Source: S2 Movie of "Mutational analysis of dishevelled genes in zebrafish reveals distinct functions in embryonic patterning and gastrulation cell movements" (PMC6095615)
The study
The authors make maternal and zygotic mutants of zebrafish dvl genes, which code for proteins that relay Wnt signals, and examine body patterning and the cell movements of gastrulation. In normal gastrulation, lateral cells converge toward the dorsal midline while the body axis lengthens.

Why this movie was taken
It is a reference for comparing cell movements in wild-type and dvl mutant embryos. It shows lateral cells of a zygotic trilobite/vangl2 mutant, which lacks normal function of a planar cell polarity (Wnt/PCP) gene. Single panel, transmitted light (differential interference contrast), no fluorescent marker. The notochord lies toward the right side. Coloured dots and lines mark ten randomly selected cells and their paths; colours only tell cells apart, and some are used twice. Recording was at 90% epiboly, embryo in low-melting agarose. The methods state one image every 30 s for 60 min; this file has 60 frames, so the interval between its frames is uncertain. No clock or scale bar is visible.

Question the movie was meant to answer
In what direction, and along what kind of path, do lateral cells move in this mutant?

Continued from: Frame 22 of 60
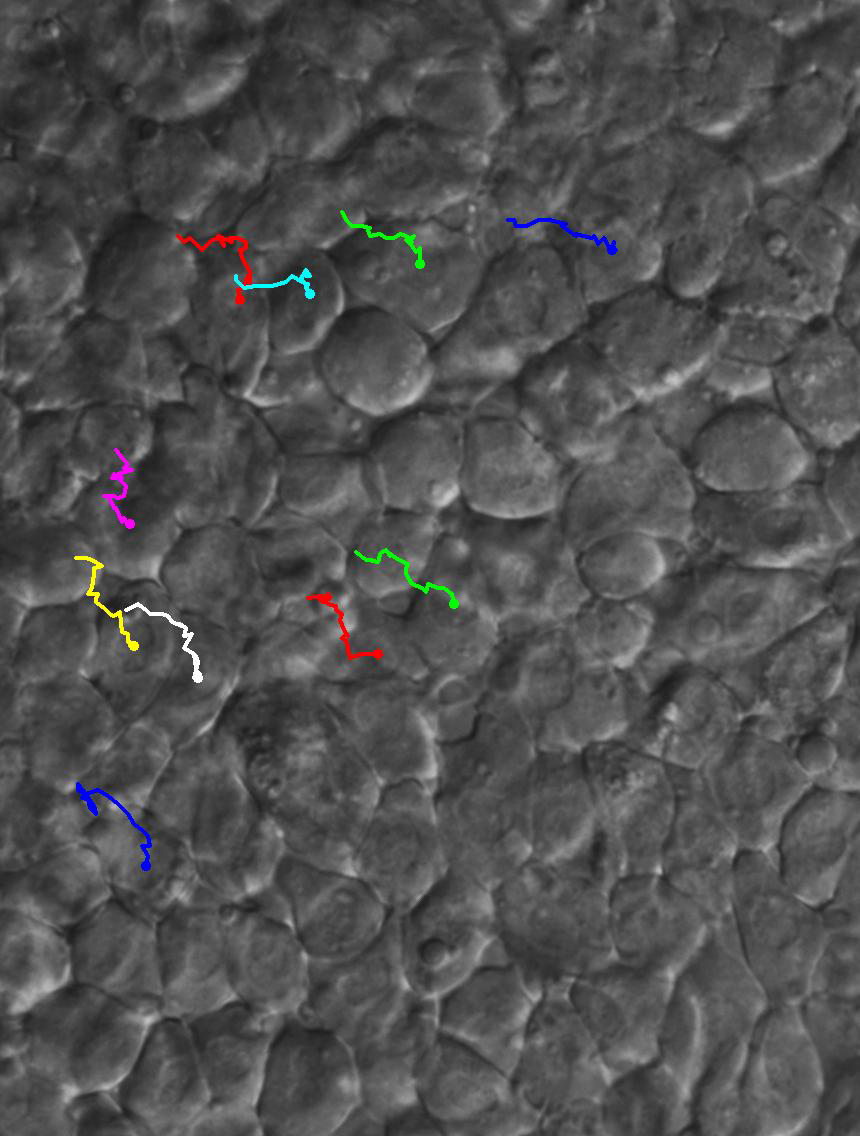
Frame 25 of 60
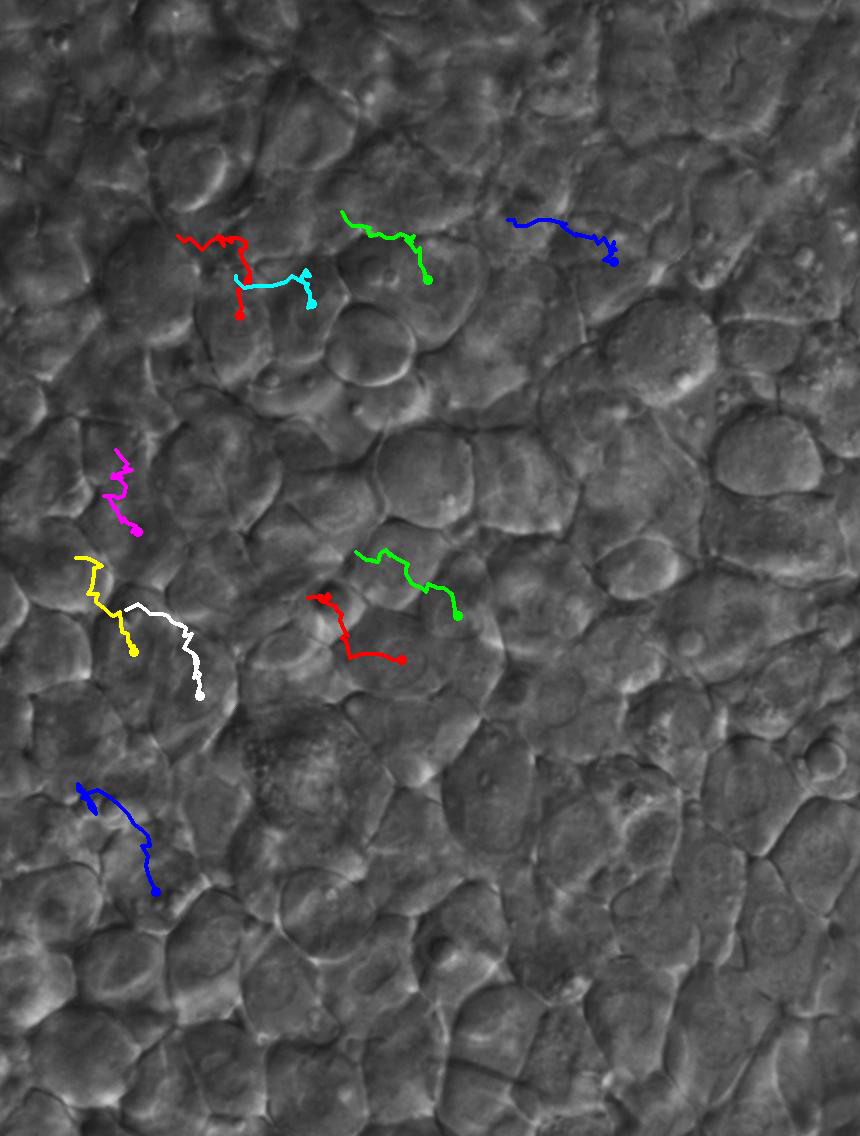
The marked lateral cells now slip together along the axis, so dorsal convergence is weak and confined mainly to one cell. All ten move in the same axial direction, the lone far-lateral cell near the large granular cell by about a quarter of a cell diameter. Most gain about a tenth or less toward the notochord. The late turner of the mid-field pair is the exception: it advances steadily by nearly a quarter, and a nucleus-like ring is now visible at its mark, which makes tracking error less likely for its turn. Its partner instead bends axially, mostly in one step, so the gap keeps closing.

Some unmarked rounded cells nearer the notochord shift dorsally with little axial movement, so the axial slip is not uniform embryo drift; regional flow plus unstable steering without normal Vangl2 is more likely.

Between the marked groups, a smooth, round cell without a visible nucleus almost certainly divides. Within one step it is replaced by two rounded cells lying one behind the other along the axis, the clearer one about four fifths of its diameter, as expected when a sphere's volume halves. Cells here therefore round up, divide and push on neighbours while they migrate. Shared mediolateral alignment is still absent.

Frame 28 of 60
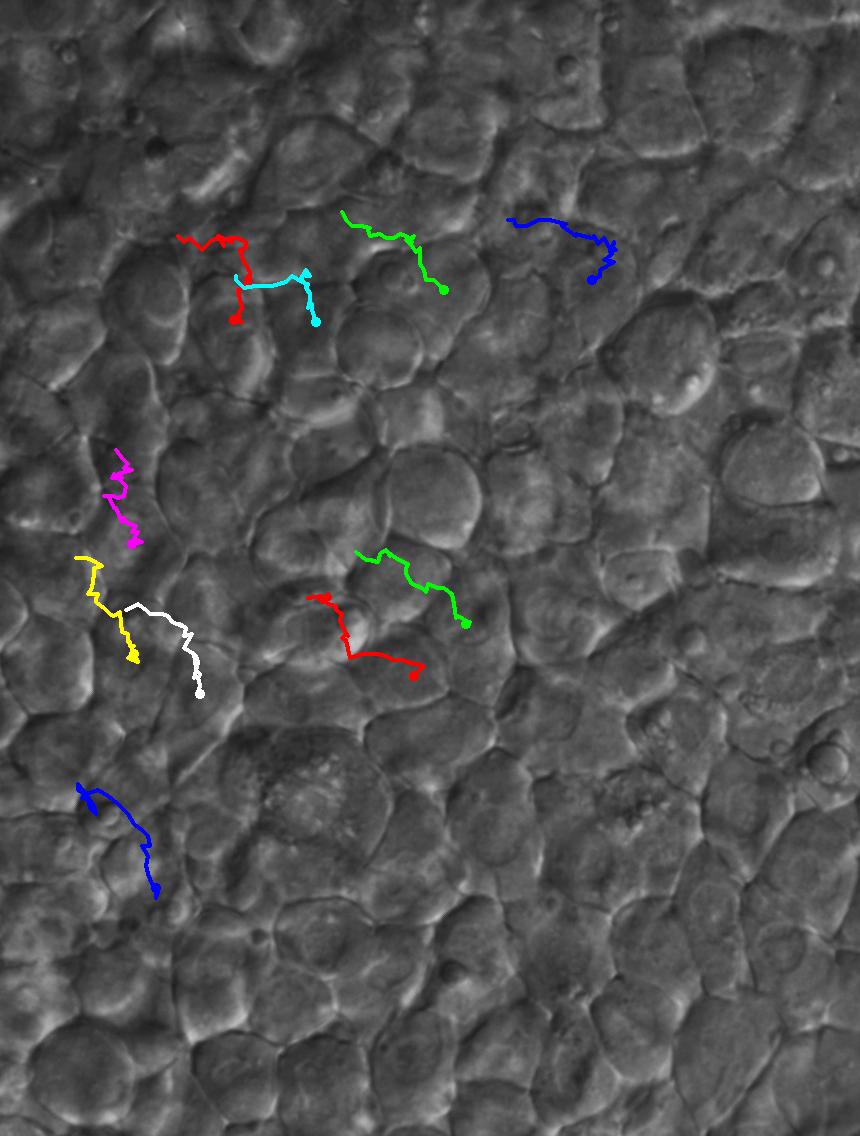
Dorsal convergence nearly stops, and the clearest mover now goes the wrong way: the originally fastest cell, nearest the notochord, retreats laterally by about a quarter of a cell diameter while slipping along the axis. A large round unmarked cell on its dorsal side barely shifts, so drift alone does not explain the retreat. An early head start toward the notochord therefore did not ensure lasting directionality, which fits unstable steering without normal Vangl2, although local pushing remains possible.

The late turner of the mid-field pair advances for two steps, then gives back part of its gain. Several other marked cells also step slightly laterally in that last step, suggesting a small shared movement or tracking jitter. Two far-lateral cells make almost no net progress.

The granular cell now looks broad and rounded, so its earlier taper was not lasting and may have reflected focus. The late turner and an unmarked neighbour appear wider mediolaterally, but several cells elsewhere remain long along the axis, so alignment is not shared.

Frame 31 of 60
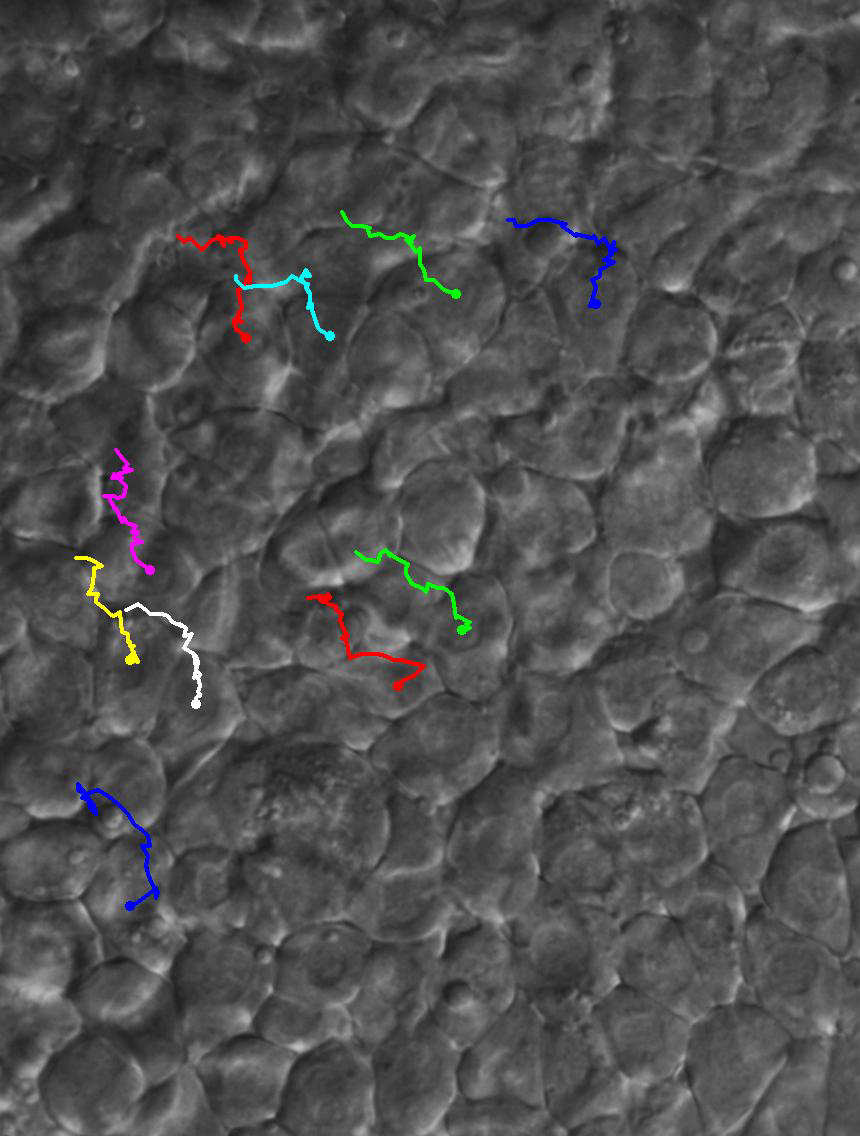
The flank now splits by region, so the cells change position without converging effectively as a group. Four marked cells toward one end of the field gain about an eighth of a cell diameter dorsally, mostly in the last step. That synchrony suggests a brief shared shift more than four independent decisions to migrate. Toward the other end, five cells lose dorsal ground, three of them only slightly.

The late turner of the mid-field pair keeps retreating after its previous reversal, which makes tracking jitter an unlikely explanation. The far-lateral cell near the granular cell backs up more, by over a quarter of a diameter, mainly in one step; unmarked neighbours do not clearly follow, but changing focus makes its mark less certain. Unstable protrusive steering without normal Vangl2 probably contributes, alongside local pushing.

The originally fastest cell stops retreating and slips axially. One unmarked cell beside the mid-field pair is obliquely elongated, but its round neighbour is not, so shared mediolateral alignment is still missing.

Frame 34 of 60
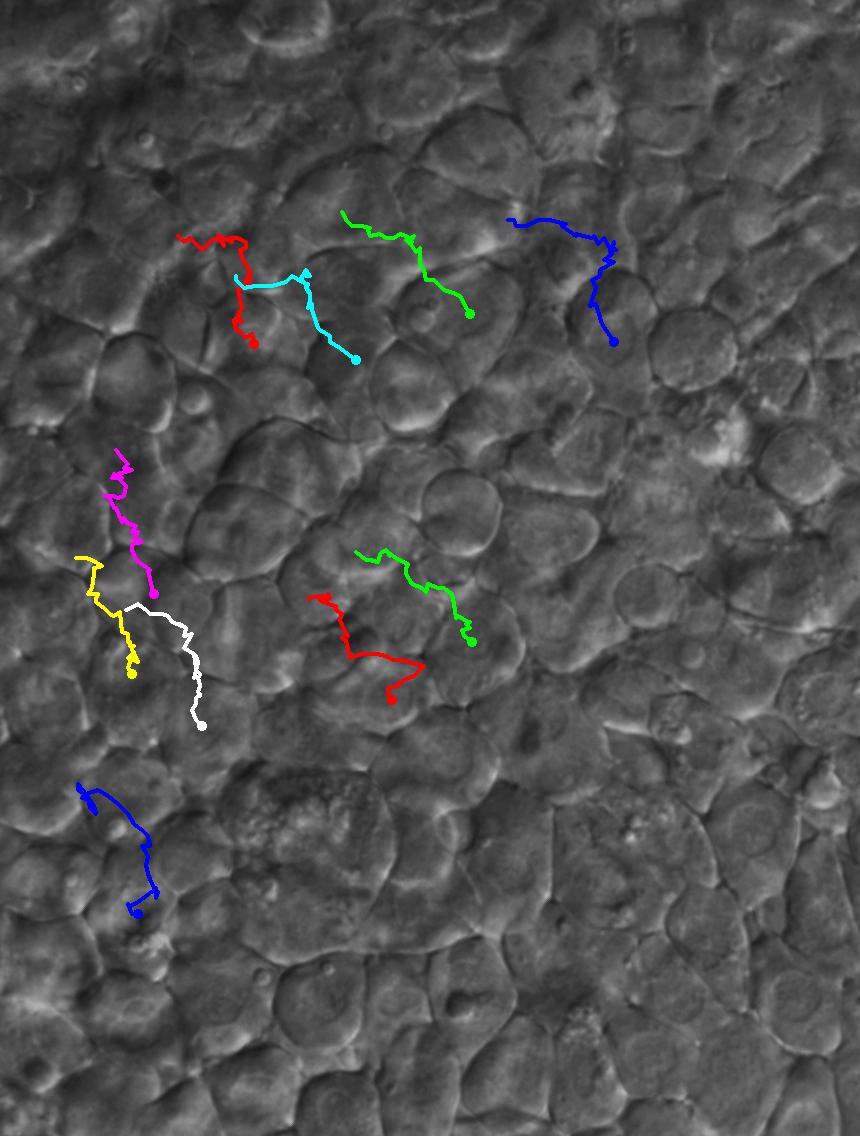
The flank resumes modest dorsal convergence, strongest toward one end, where marked and unmarked cells advance together. A far-lateral cell there speeds up over the last two steps and gains about a quarter of a cell diameter. The originally fastest cell, nearest the notochord, ends its retreat and gains about a fifth, while slipping twice as far along the axis in two spurts. A round unmarked cell on its dorsal side moves dorsally by a similar amount but less axially, so shared flow probably carries part of this motion, with local motility or pushing adding to it. This regional advance therefore lasts longer than the brief shift I described.

Elsewhere, the late turner still loses slight dorsal ground while its partner regains some. The far-lateral cell near the granular cell stops backing up and recovers slightly. Reversible headings again fit unstable steering without normal Vangl2.

Another smooth, round cell, close to the mid-field pair, lengthens along the axis and in the next step is replaced by a smaller round cell with a second small profile behind it. This is very probably another division, again along the axis, and a local source of jostling. The cell nearest the notochord now looks longer along the axis, while round neighbours stay round, so shared mediolateral alignment remains absent, though focus has shifted.

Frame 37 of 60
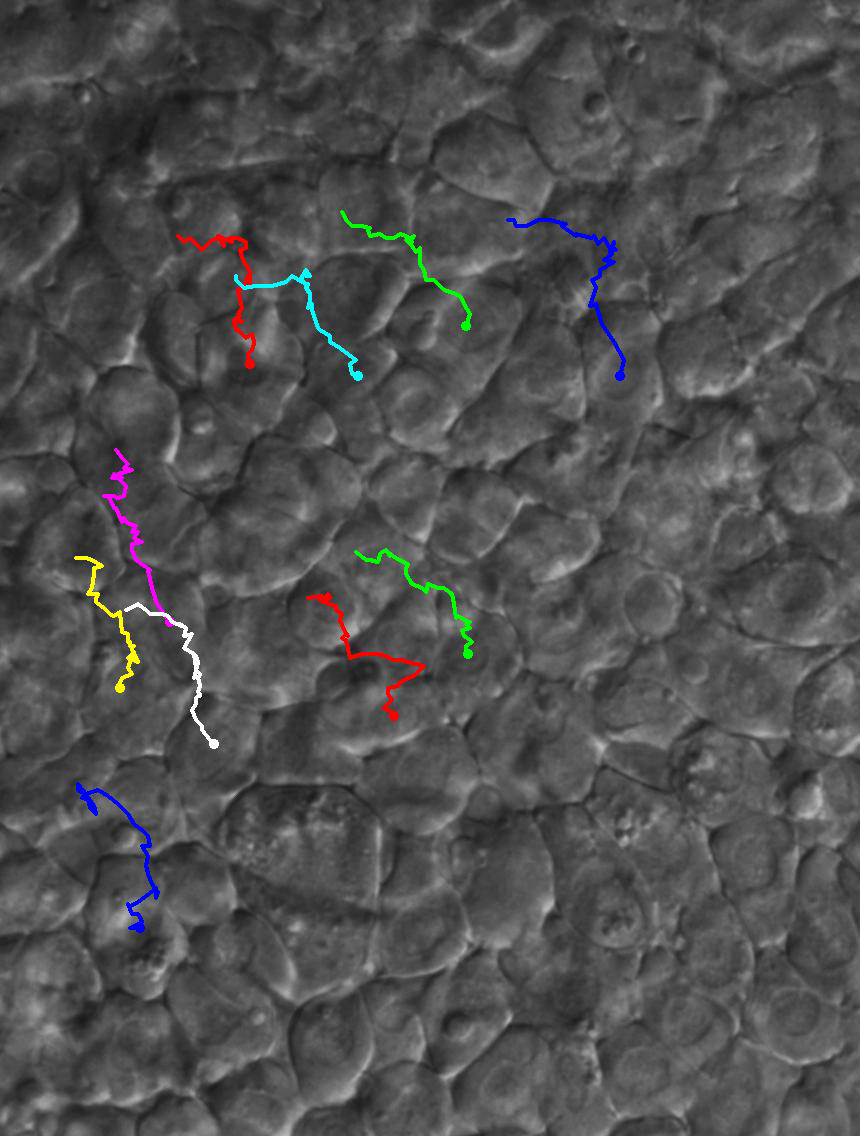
The flank now slides as a group along the axis with almost no dorsal gain. All ten marked cells move the same axial way, most by an eighth to a quarter of a cell diameter. The granular cell and an unmarked vesicle-bearing cell beyond it shift about as far, so regional flow or slight embryo movement accounts for most of this. The cell nearest the notochord and one far-lateral cell travel farther, by about a third, so they probably add their own motility or are pushed.

The regional dorsal advance I described has stalled. Convergence passes to two neighbouring far-lateral cells, each gaining about a seventh, while a third beside them retreats slightly, mainly in the first step. Such opposite headings within one small group cannot come from uniform drift; they fit unstable steering without normal Vangl2 or local jostling.

Slanted borders sharpen beside the granular cell, but focus changes, so neither division nor intercalation can be claimed. Shared mediolateral alignment is still lacking.

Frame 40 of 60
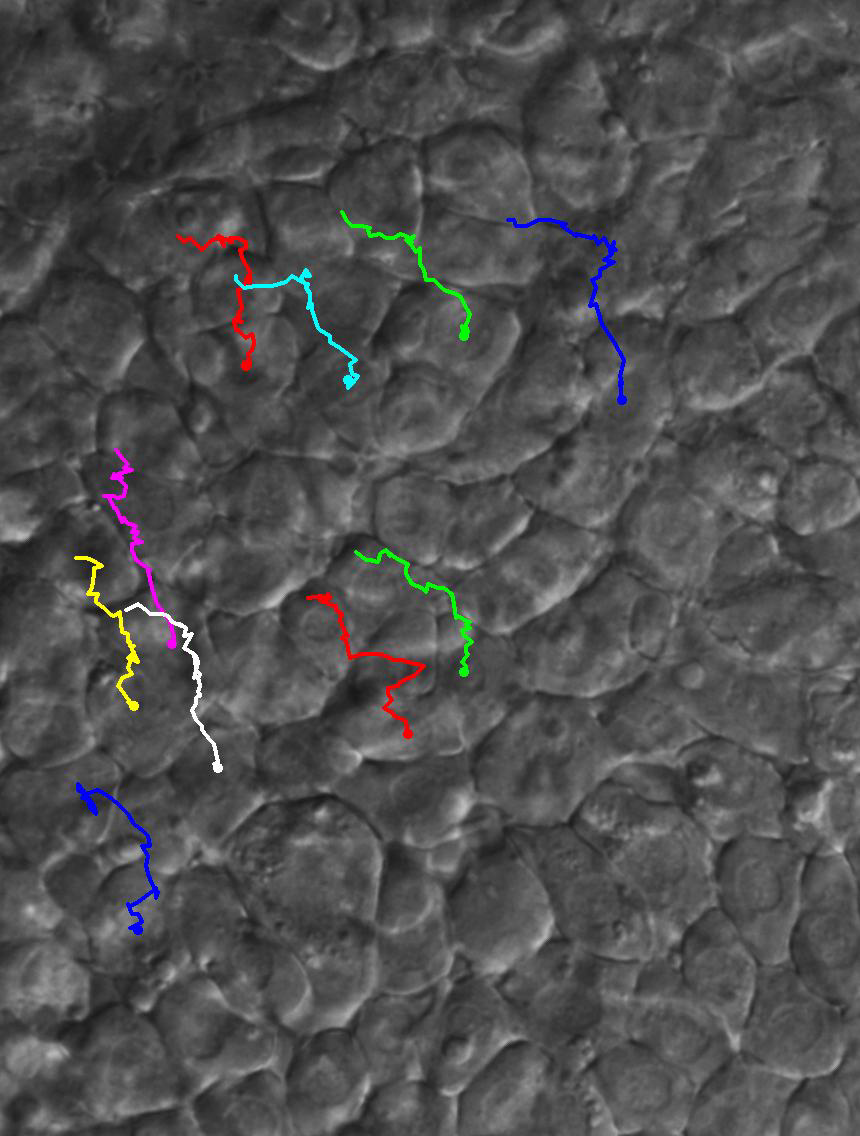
The flank still slips mainly along the axis, and dorsal headings keep switching from cell to cell. In the mid-field pair, the late turner ends its long retreat and regains about a sixth of a cell diameter toward the notochord, nearly all in the first step. Its partner loses a little dorsal ground, so the gap narrows without clear intercalation. A far-lateral cell that had been retreating also gains about a sixth, while its two advancing neighbours turn mostly axial, travelling about a quarter.

The axial slip is now regional: the granular cell moves about an eighth of a diameter, the marked cell nearest it barely moves, and one marked cell toward the opposite end stalls while its neighbour retreats slightly. Uniform drift cannot produce this pattern. Reversible protrusive steering without normal Vangl2, plus local pushing, probably does.

The granular cell rounds from its boxy outline, again probably partly through focus. A few mid-field cells look broader mediolaterally, but alignment is not shared.

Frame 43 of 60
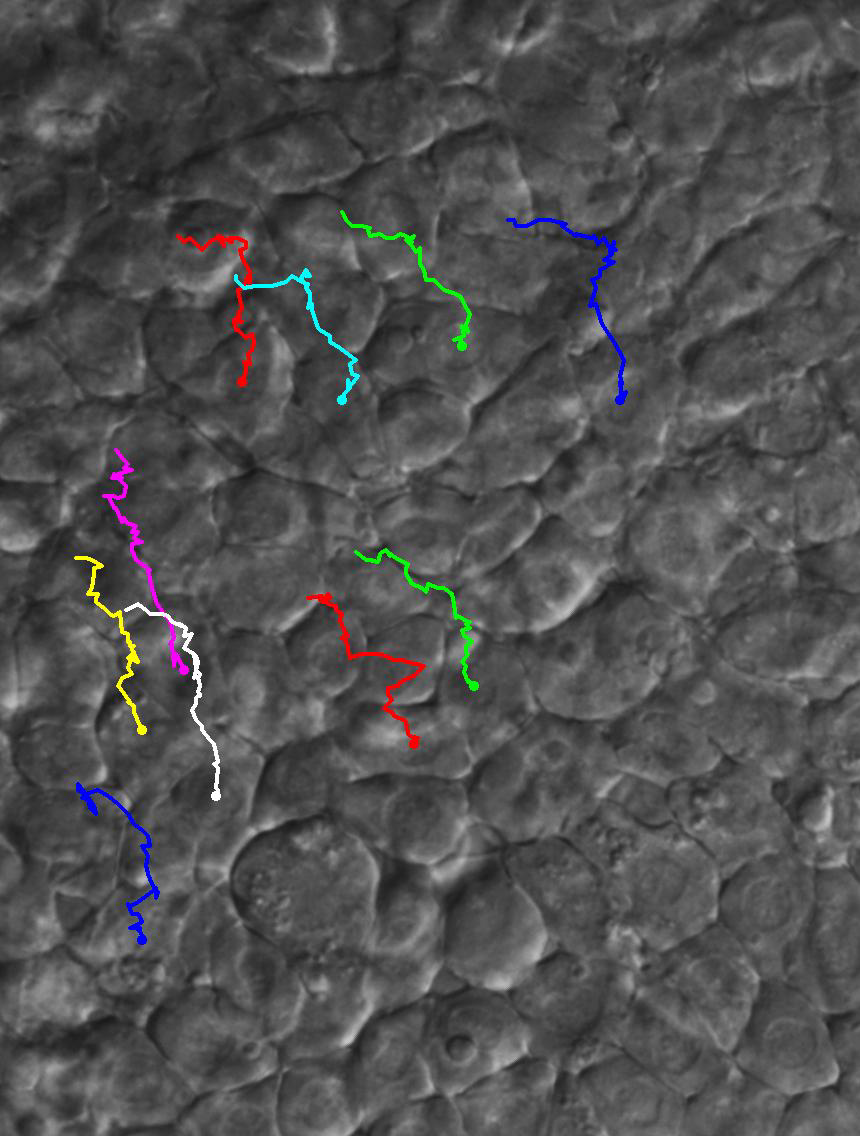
The flank still slips along the axis rather than converging, and the movement is strongest in the three neighbouring far-lateral cells, which each travel about a quarter of a cell diameter. They do so unevenly: one makes most of its advance in the first step, while another moves forward, backs up and then goes forward again.

Dorsal headings divide by region. The mid-field pair and two of the far-lateral trio gain about a tenth, whereas the marked cells toward the opposite end lose slight dorsal ground. The cell nearest the notochord, which had covered the most axial distance, makes no net progress.

The granular cell shifts about an eighth of a diameter axially, and most unmarked tissue, including that beyond it, moves a seventh to a fifth. The vesicle-bearing cell is an exception and stays nearly put. The axial slip is therefore field-wide, with individual cells held back locally, perhaps by crowding. Cells without normal Vangl2 remain motile but do not sustain a shared dorsal heading. The granular cell rounds further as neighbours appear along its edge; a focus change or rounding of the cell itself could explain this. Shared mediolateral alignment remains absent.

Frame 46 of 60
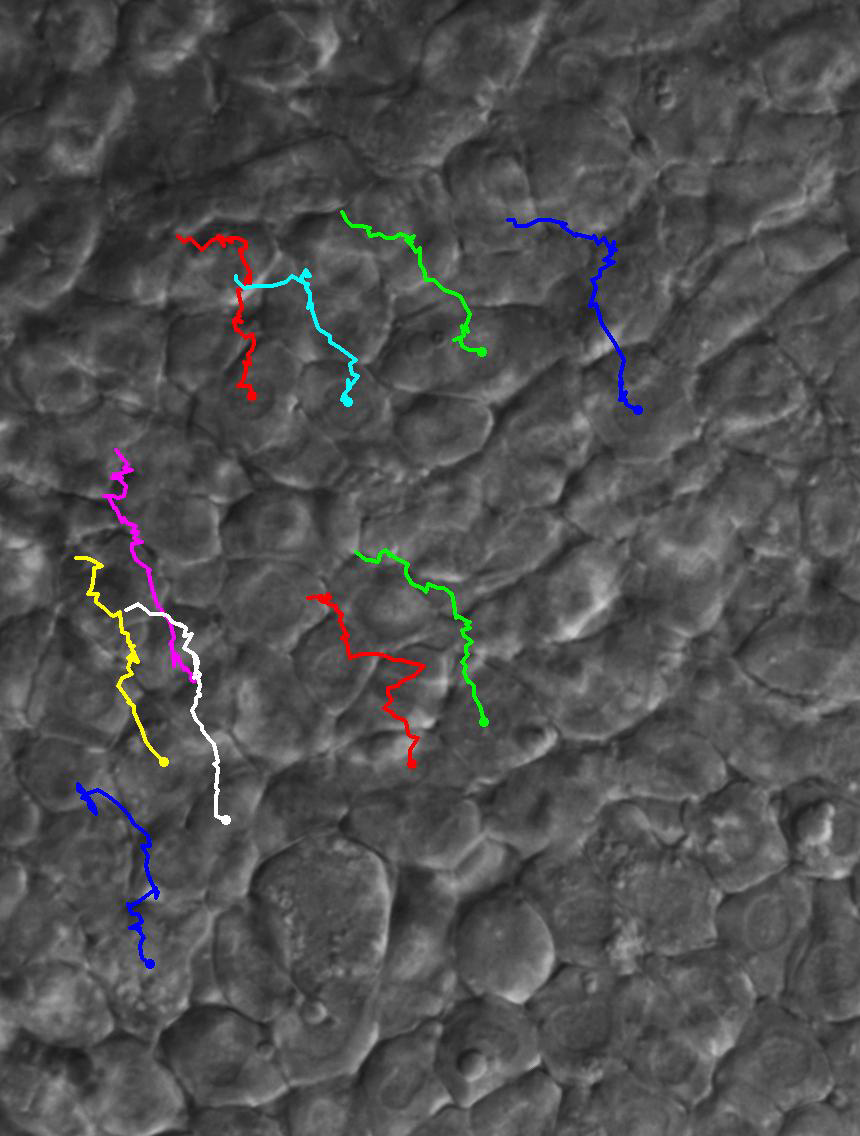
The flank resumes a slight dorsal shift, but much of it is shared rather than cells steering independently. Nine of the ten marked cells gain ground toward the notochord, most by a fifth of a cell diameter or less. The granular cell and the vesicle-bearing cell shift dorsally and axially by a tenth to a sixth as well, and so does most unmarked tissue. Several marked cells gain dorsally mainly in the last step, when the vesicle-bearing cell also jumps, so tissue flow or slight embryo movement probably carries them together.

Some cells depart from this background. One far-lateral cell moves about two fifths of a diameter, obliquely, and one of the mid-field pair travels as far but mostly axially. Its partner, the late turner, gains nothing dorsally despite the shared shift, again fitting unreliable steering without normal Vangl2, or local obstruction.

The granular cell tapers again as an oval neighbour becomes distinct along its lateral side. Squeezing is possible, but changing focus could reveal both. Toward the end farthest from the granular cell, some unmarked cells now look obliquely elongated, while cells near the granular cell stay rounded; any alignment is local and not shared across the flank.

